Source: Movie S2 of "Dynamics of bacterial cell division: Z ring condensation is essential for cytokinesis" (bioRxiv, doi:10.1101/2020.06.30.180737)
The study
The authors film division proteins in living Bacillus subtilis. The tubulin homolog FtsZ forms filaments that gather into a Z ring at midcell; earlier work showed that these filaments treadmill around the division plane. The authors track single molecules of the other division proteins to learn which ones behave alike, and test what the FtsZ binding proteins do.

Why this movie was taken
It covers three FtsZ binding proteins, one per panel: EzrA (top left, strain bMH42), SepF (top right, bMH372) and ZapA (bottom left, bMH49); the bottom right panel is empty. The movie opens with a still image of the Z rings (FtsZ-mNeonGreen). It then shows the HaloTag fusion of each protein, sparsely labelled with JF549 dye so that single molecules can be seen by TIRF microscopy. SepF-HaloTag was made at low level from an extra gene copy. Everything is in greyscale. Images were taken every 1 s for 200 s; every other one is shown, at 30 frames per second (60x actual speed). Scale bar 5 µm.

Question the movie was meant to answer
How do single molecules of EzrA, SepF and ZapA behave over time, and where are they relative to the Z rings?

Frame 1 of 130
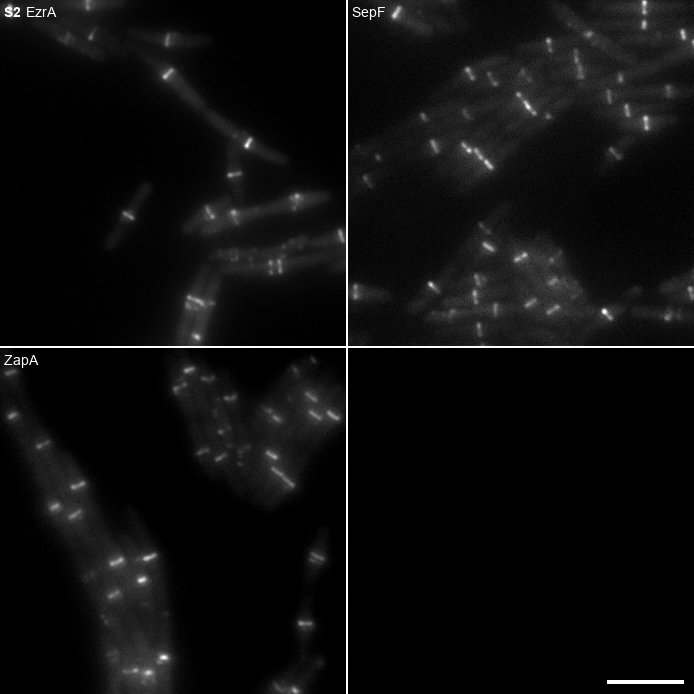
These dividing *B. subtilis* cells have gathered FtsZ into Z rings, each marking where a septum will be built. FtsZ-mNeonGreen shows as narrow bands crossing the rods, usually near midcell, over a dim haze that is probably unassembled FtsZ and short filaments in the cytoplasm. Earlier work showed that FtsZ filaments treadmill: GTP-bound subunits add at one end and leave at the other, so the polymer travels around the ring while each subunit stays put.

EzrA and SepF bind FtsZ and can link it to the membrane, while ZapA is a cytoplasmic protein thought to bundle filaments. The coming single-molecule movies ask whether each protein sits still on the filaments until its subunit leaves, or moves around the division plane as the synthesis enzymes are known to do.

The cells are at different division stages. Most bands span the cell width, a few are short, bright spots that may be constricting rings, and one rod in the EzrA panel holds two closely spaced bands, perhaps rings not yet merged or flanking a septum. Its neighbour has only scattered, faint patches, consistent with a ring still assembling. This still is a map only; it shows no treadmilling and none of the three binding proteins yet.

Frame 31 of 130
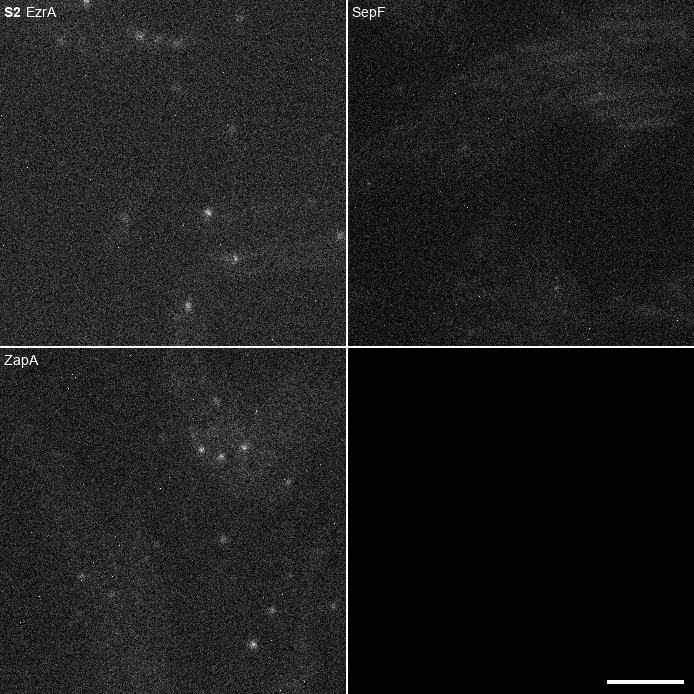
Individual EzrA and ZapA molecules are docked at Z rings, as expected for proteins that bind FtsZ directly. The view has switched from FtsZ to the sparse HaloTag label, so the bands have not disassembled; they are simply no longer shown. Several EzrA spots fall where the still showed bands, including the ring of the isolated rod. One lies over the faint patches I read as an assembling ring, which suggests EzrA joins FtsZ before a tight band forms.

In the crowded upper cells, three ZapA molecules sit on short or patchy FtsZ structures. Other EzrA spots lie away from any band, perhaps membrane-bound molecules outside the ring. The brightest lower ZapA spots lie outside the visible cells, so they are probably dye on the glass.

SepF shows only a few faint spots, some near rings, over a cell-shaped haze that may be mobile SepF or autofluorescence. This fits its low expression and sparse labelling. One time point cannot show whether these molecules stay put or move.

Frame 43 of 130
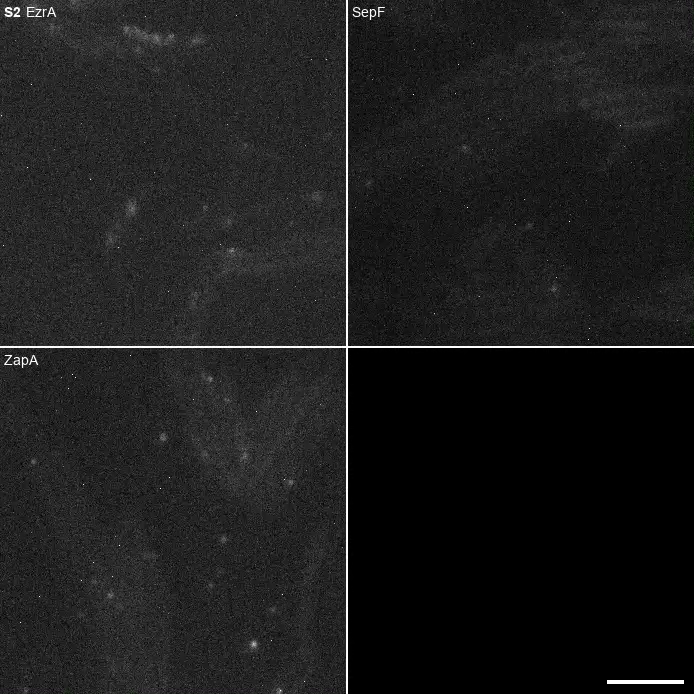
Over about 24 s, the binding proteins behave like molecules that dock, hold still and vanish, with no clear directional travel. A ZapA pair in the upper cells appears early and stays in place for roughly 16 s. Nearby, the three-molecule cluster gives way to four in a row, then fades to one or two weak spots, so molecules seem to come and go at the same structures. Three faint SepF spots hold their positions throughout, each on or beside a mapped band. Division synthases, which move at tens of nanometres per second in other work, would have travelled more than half a micrometre. Stuck dye could explain some fixed spots.

Most EzrA turns over faster, with spots replaced within seconds, but one EzrA over the faint patches in the right-hand cells stays put for about 22 s. In the isolated rod, EzrA spreads along roughly half the 5 µm length, then dims. Its brightest pair lies about 0.5 µm to either side of the mapped ring, so the signal probably includes membrane-bound EzrA outside it.

Each disappearance could be unbinding, probably when an FtsZ subunit leaves, or dye bleaching.

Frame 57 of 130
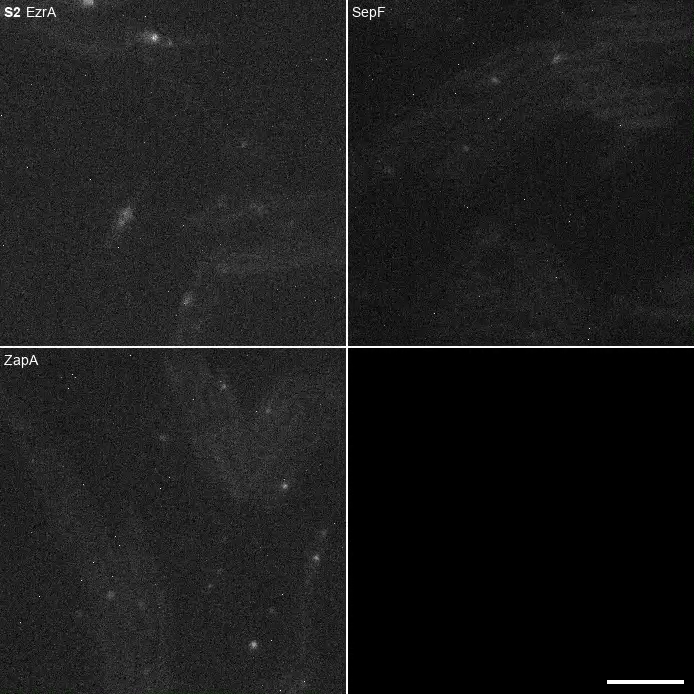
The binding proteins keep exchanging on structures that outlast them: molecules leave, others dock at or near the same place, and none travels at treadmilling speed over these 28 s. One ZapA in the upper cells vanishes, and after a gap another appears about 1 µm away and holds for roughly 16 s. At the lower edge of this group, a second ZapA site goes dark for about 8 s, lights again in the same place, then gives way to a brighter spot about 0.4 µm away on the same long band, more like replacement or blinking than gliding. SepF does the same at lower density: one molecule persists throughout on its band, while another arrives midway on another band and stays still.

EzrA now shows two behaviours. One molecule docks at the ring of a lower cell and stays for the last 16 s or so, and a dimmer one sits beside a ring of the upper chain throughout. In the isolated rod, by contrast, spots shift along the length and signal recurs at the mapped ring. This would fit membrane-anchored EzrA diffusing between stays at a ring, though 2 s sampling cannot separate diffusion from exchange.

The brightest ZapA spot outside the cells has not moved, so stage drift is negligible. Its persistence shows that dye signal can last this long, but bleaching could still end other tracks.

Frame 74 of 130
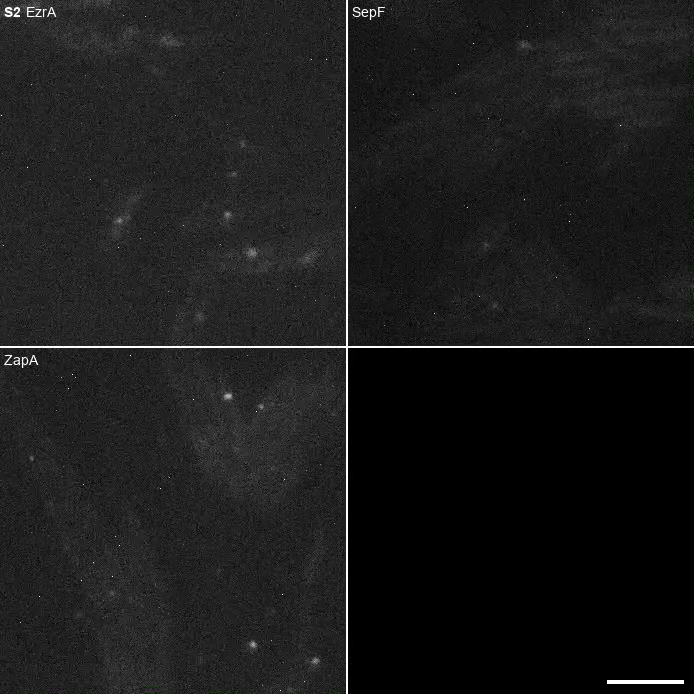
ZapA and SepF continue to dock and then disappear without travelling. In the upper cells, one ZapA molecule arrives as earlier ones disappear, holds its place for about 30 s, then vanishes, while a neighbouring pair appears later and stays fixed for the last 16 s. A protein carried along at about 28 nm/s, a typical treadmilling speed (PMC8079713), would have moved more than 0.8 µm in 30 s. A SepF molecule in the upper cells stays put for another 18 s before disappearing, about 32 s in all. In the lower cells, two new SepF molecules dock on mapped rings, one near the start and one about 14 s in, and both are still there at the end.

EzrA turns over faster in most places, but its sites are reused. One position in the right-hand cells lights, dims and lights again, as expected if successive molecules visit the same structure, although dye blinking could look similar. The EzrA at the lower cell's ring holds for about 18 s more before it goes. In the isolated rod, the brightest spot keeps shifting to and from the ring.

The 30 s stays are longer than the roughly 8 s FtsZ subunit lifetime reported elsewhere (PMC10994842). They may be long-lived outliers, rebinding or stuck dye.

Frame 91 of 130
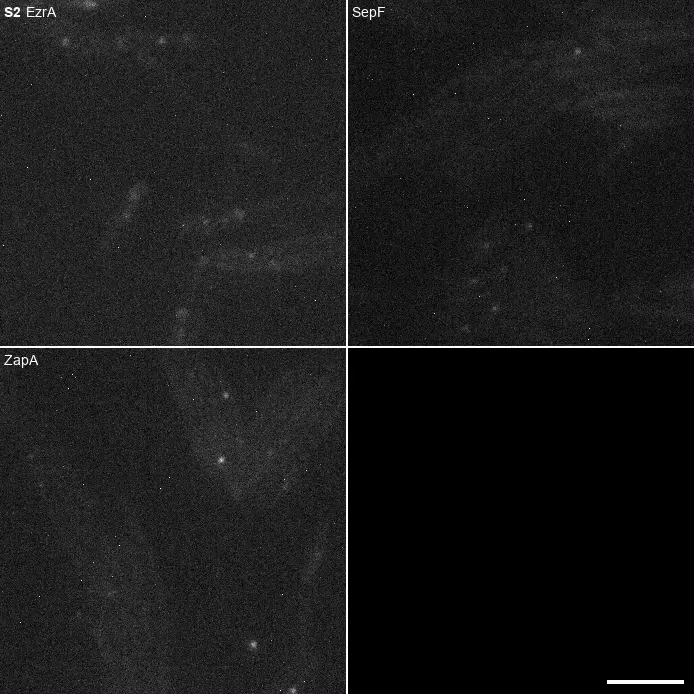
Fixed binding sites are being occupied again after falling empty, the strongest sign so far that the molecules exchange on a structure that outlasts them. In the upper ZapA cells, one bright molecule disappears early in these 34 s, its site stays dark for about 20 s, and signal then returns within about 0.15 µm, from a second molecule or a blinking dye. At the lower edge of the group, a new ZapA appears and holds still for about 22 s. SepF matches this: a molecule newly seen in the upper cells stays fixed on a ring for about 30 s, while two lower sites keep their places and a third lights at another ring.

EzrA again combines fixed and mobile behaviour. In the right-hand cells, one site carries signal for about 28 s and another, over the patchy FtsZ, for about 14 s, without travel. The isolated rod keeps rearranging and sometimes smears along its length, as expected for membrane-bound EzrA diffusing.

A ZapA-panel spot at the edge of the left-hand chain also drops abruptly to a faint trace early on without leaving its place, so bleaching or blinking can mimic unbinding.

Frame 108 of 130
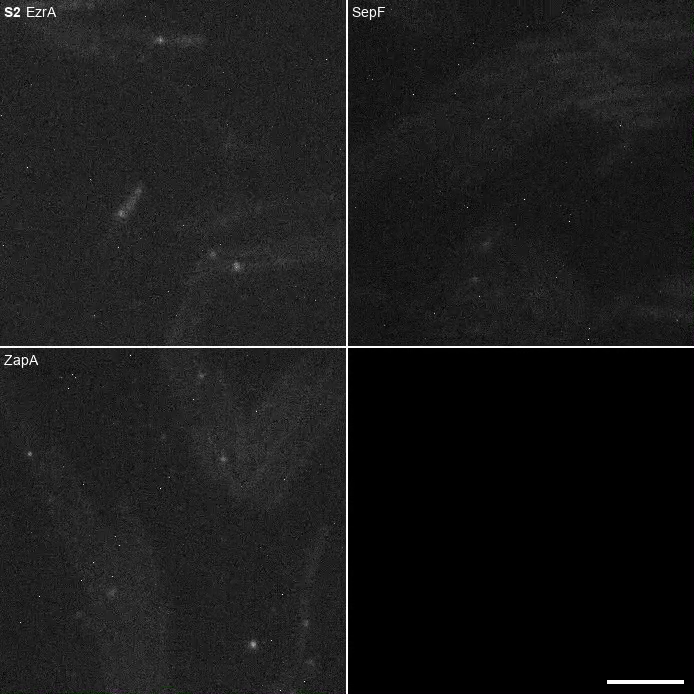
ZapA holds still and is exchanged in place, while EzrA shows two behaviours, fixed and mobile. In the upper cells, one ZapA site keeps its signal for all 34 s without moving. It is nearly twice as bright for only the first few seconds, then returns to its earlier level, which suggests a second labelled ZapA docked there briefly, plausible since ZapA forms dimers and tetramers. A neighbour holds its ring for about 20 s and disappears; a bright spot then shows about 1.7 µm away over the patchy FtsZ and is soon gone. That jump is far too quick for treadmilling-speed travel, so it is probably a different molecule.

Two SepF sites in the lower cells stay put throughout and a third holds its ring for about 30 s, but the upper molecule is gone within about 12 s. Unbinding and bleaching both fit.

EzrA in the uppermost cells stays at one spot beside a mapped ring for the last 18 s or so, next to a smear about 3 µm long by the end. In the isolated rod, signal holds near the ring while a smear fills only one half of the cell over the last 10 s. Both smears are longer than a cell is wide, which suggests EzrA diffusing in the membrane beyond a ring.

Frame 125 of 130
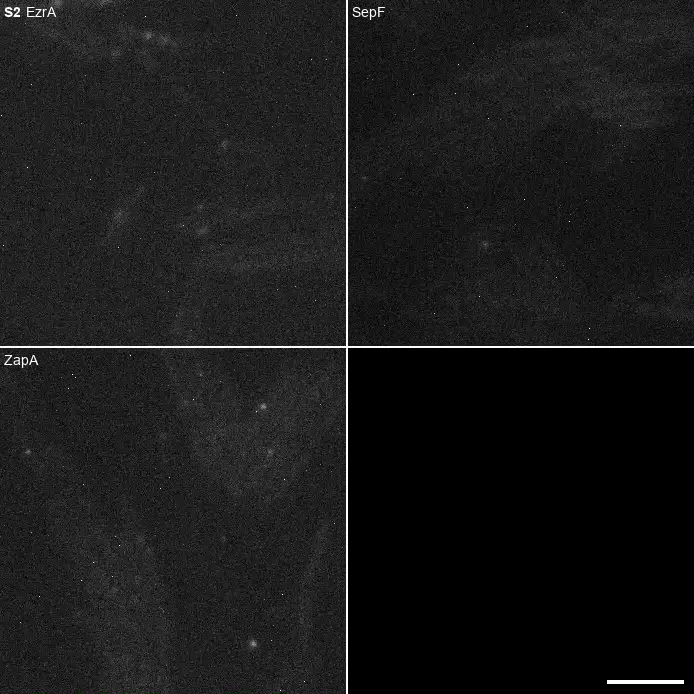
ZapA and SepF still dock, hold and leave. In the upper ZapA cells, one molecule disappears within 18 s while two new ones appear and stay fixed for the last 18 and 26 s. The longer-held one sits on a ring that a ZapA had left about 20 s before, so the same ring is occupied again. At about 28 nm/s they would have moved roughly 0.5 and 0.7 µm, several times any shift seen. One lower SepF site holds its signal for all 34 s, its neighbour goes dark early, and a molecule in the upper cells shows only briefly.

EzrA's two behaviours occur among the same cells. In the uppermost group, signal beside a mapped ring lasts for about 24 s and another molecule, away from any band, holds for about 18 s; both are then gone, while nearby spots redistribute. In the right-hand cells, EzrA now appears at positions 1 µm or more apart within seconds, so the stays I noted there earlier were not lasting. The shifts go both ways along the cells, as expected for membrane diffusion or exchange rather than treadmilling.

With only the opening still to mark the rings, I cannot confirm that every new site lies on FtsZ.

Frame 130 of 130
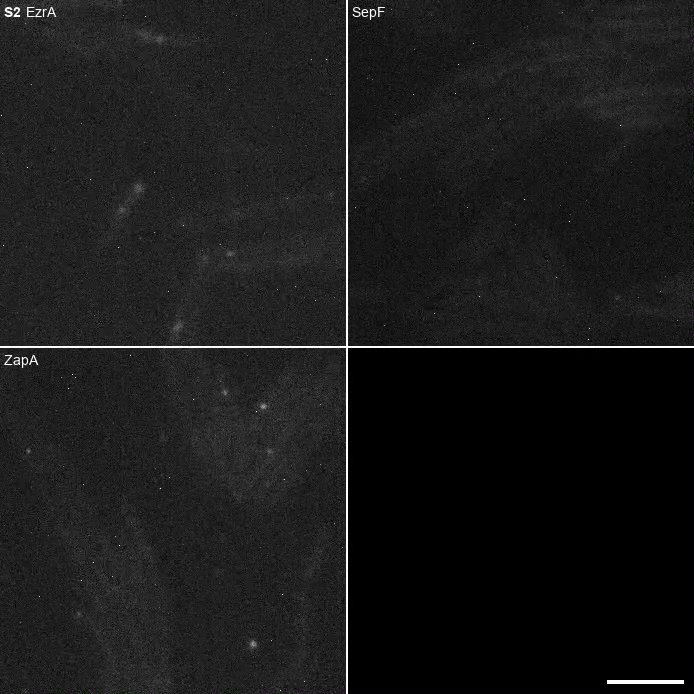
ZapA and SepF finish as they began, docking, holding still and disappearing. In the upper cells, the two ZapA molecules I timed earlier have not moved in these 10 s, extending their stays to roughly 28 and 36 s. At about 28 nm/s, the longer stay would have meant about 1 µm of travel. A third ZapA docks partway through, within about 0.3 µm of a site used before, and holds for about 6 s. The long-lived lower SepF site goes dark after carrying signal, with brief gaps, for about 128 s, through unbinding or bleaching.

EzrA keeps redistributing. In the isolated rod, signal shifts from the ring region to near one pole, about 1.8 µm away, then occupies both, over a haze that fills the cell and probably reflects EzrA in its membrane. In the right-hand cells, most EzrA spots change position within seconds, though one returns to the patchy FtsZ site and stays for the last 8 s.

The fixed stays fit proteins bound to stationary FtsZ subunits while the filament treadmills past, rather than cargo carried around the ring. Without a live FtsZ signal, this movie cannot prove it.

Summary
FtsZ filaments form Z rings that organise division, and EzrA, SepF and ZapA bind them. The opening still maps the rings at different stages of assembly; the following 200 s show sparse single molecules. ZapA and SepF dock, hold still for seconds to tens of seconds and disappear, and signal returns at the same sites, once after about 20 s of darkness. Two ZapA molecules hold for about 28 and 36 s up to the end, and one ZapA site in the upper cells carries signal for about 74 s. SepF stays sparse, but two lower ring sites keep their signal, with brief gaps, for about 68 and 128 s.

EzrA both holds still at rings and redistributes along cells, most clearly in the isolated rod, where it ranges along the membrane as well as visiting the ring. Stationary docking fits binding to FtsZ subunits that stay put while filaments treadmill (PMC10994842), a mechanism known from other work.

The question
The movie answers this in large part. ZapA and SepF molecules that can be followed for at least 14 s shift at a median of only about 3 and 2 nm/s; one of 38 ZapA and none of 13 SepF exceed 12 nm/s, well below the roughly 28 nm/s of treadmilling (PMC8079713). In the companion movie of synthases, up to about a fifth of such tracks do. Some EzrA molecules are equally fixed, while others are mobile. All three favour rings: of spots lasting about 10 s or more inside cells, 42% of EzrA, 48% of SepF and 56% of ZapA lie within 0.25 µm of an opening band, an area that covers only 12 to 19% of the cells. EzrA also appears well away from rings.

Live FtsZ is absent, so treadmilling and exact colocalisation are not shown, and immobile FtsZ filaments, reported elsewhere (PMC8079713), could also hold molecules still. Bleaching, blinking and stuck dye blur lifetimes, SepF spots are few, and sampling every 2 s misses brief binding.

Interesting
1. Around frames 103 to 111, an EzrA smear fills one half of the isolated rod, from the ring to one pole, while the other half stays near background; earlier, both halves carried signal. The ring or a growing septum may hinder membrane diffusion, though few molecules are involved. Confidence is low to moderate. Test: fast EzrA tracking with a membrane stain, plus bleaching of one cell half.

2. One ZapA-panel spot at the edge of the left-hand chain creeps about 0.8 µm along it between frames 41 and 130 (about 4 nm/s), dimming for about a minute midway but staying on the same path. A ZapA site on a ring further down the same chain creeps only about 0.35 µm in the same general direction, and a glass-bound spot stays fixed. Growth probably pushes the chain outward, carrying a bound molecule or adhering dye. Confidence is moderate to high for movement, moderate for growth, low for identity. Test: track cell outlines, with and without growth.

3. Many ZapA and SepF signals far exceed the roughly 8 s FtsZ lifetime reported elsewhere (PMC10994842), and the longest SepF ones all sit on or beside rings, which argues against dye stuck on glass. They may reflect multivalent binding, rebinding or dye stuck in cells. Confidence is low to moderate. Test: two-colour tracking with FtsZ, bleaching-corrected dwell times, and a slow-GTPase FtsZ mutant.

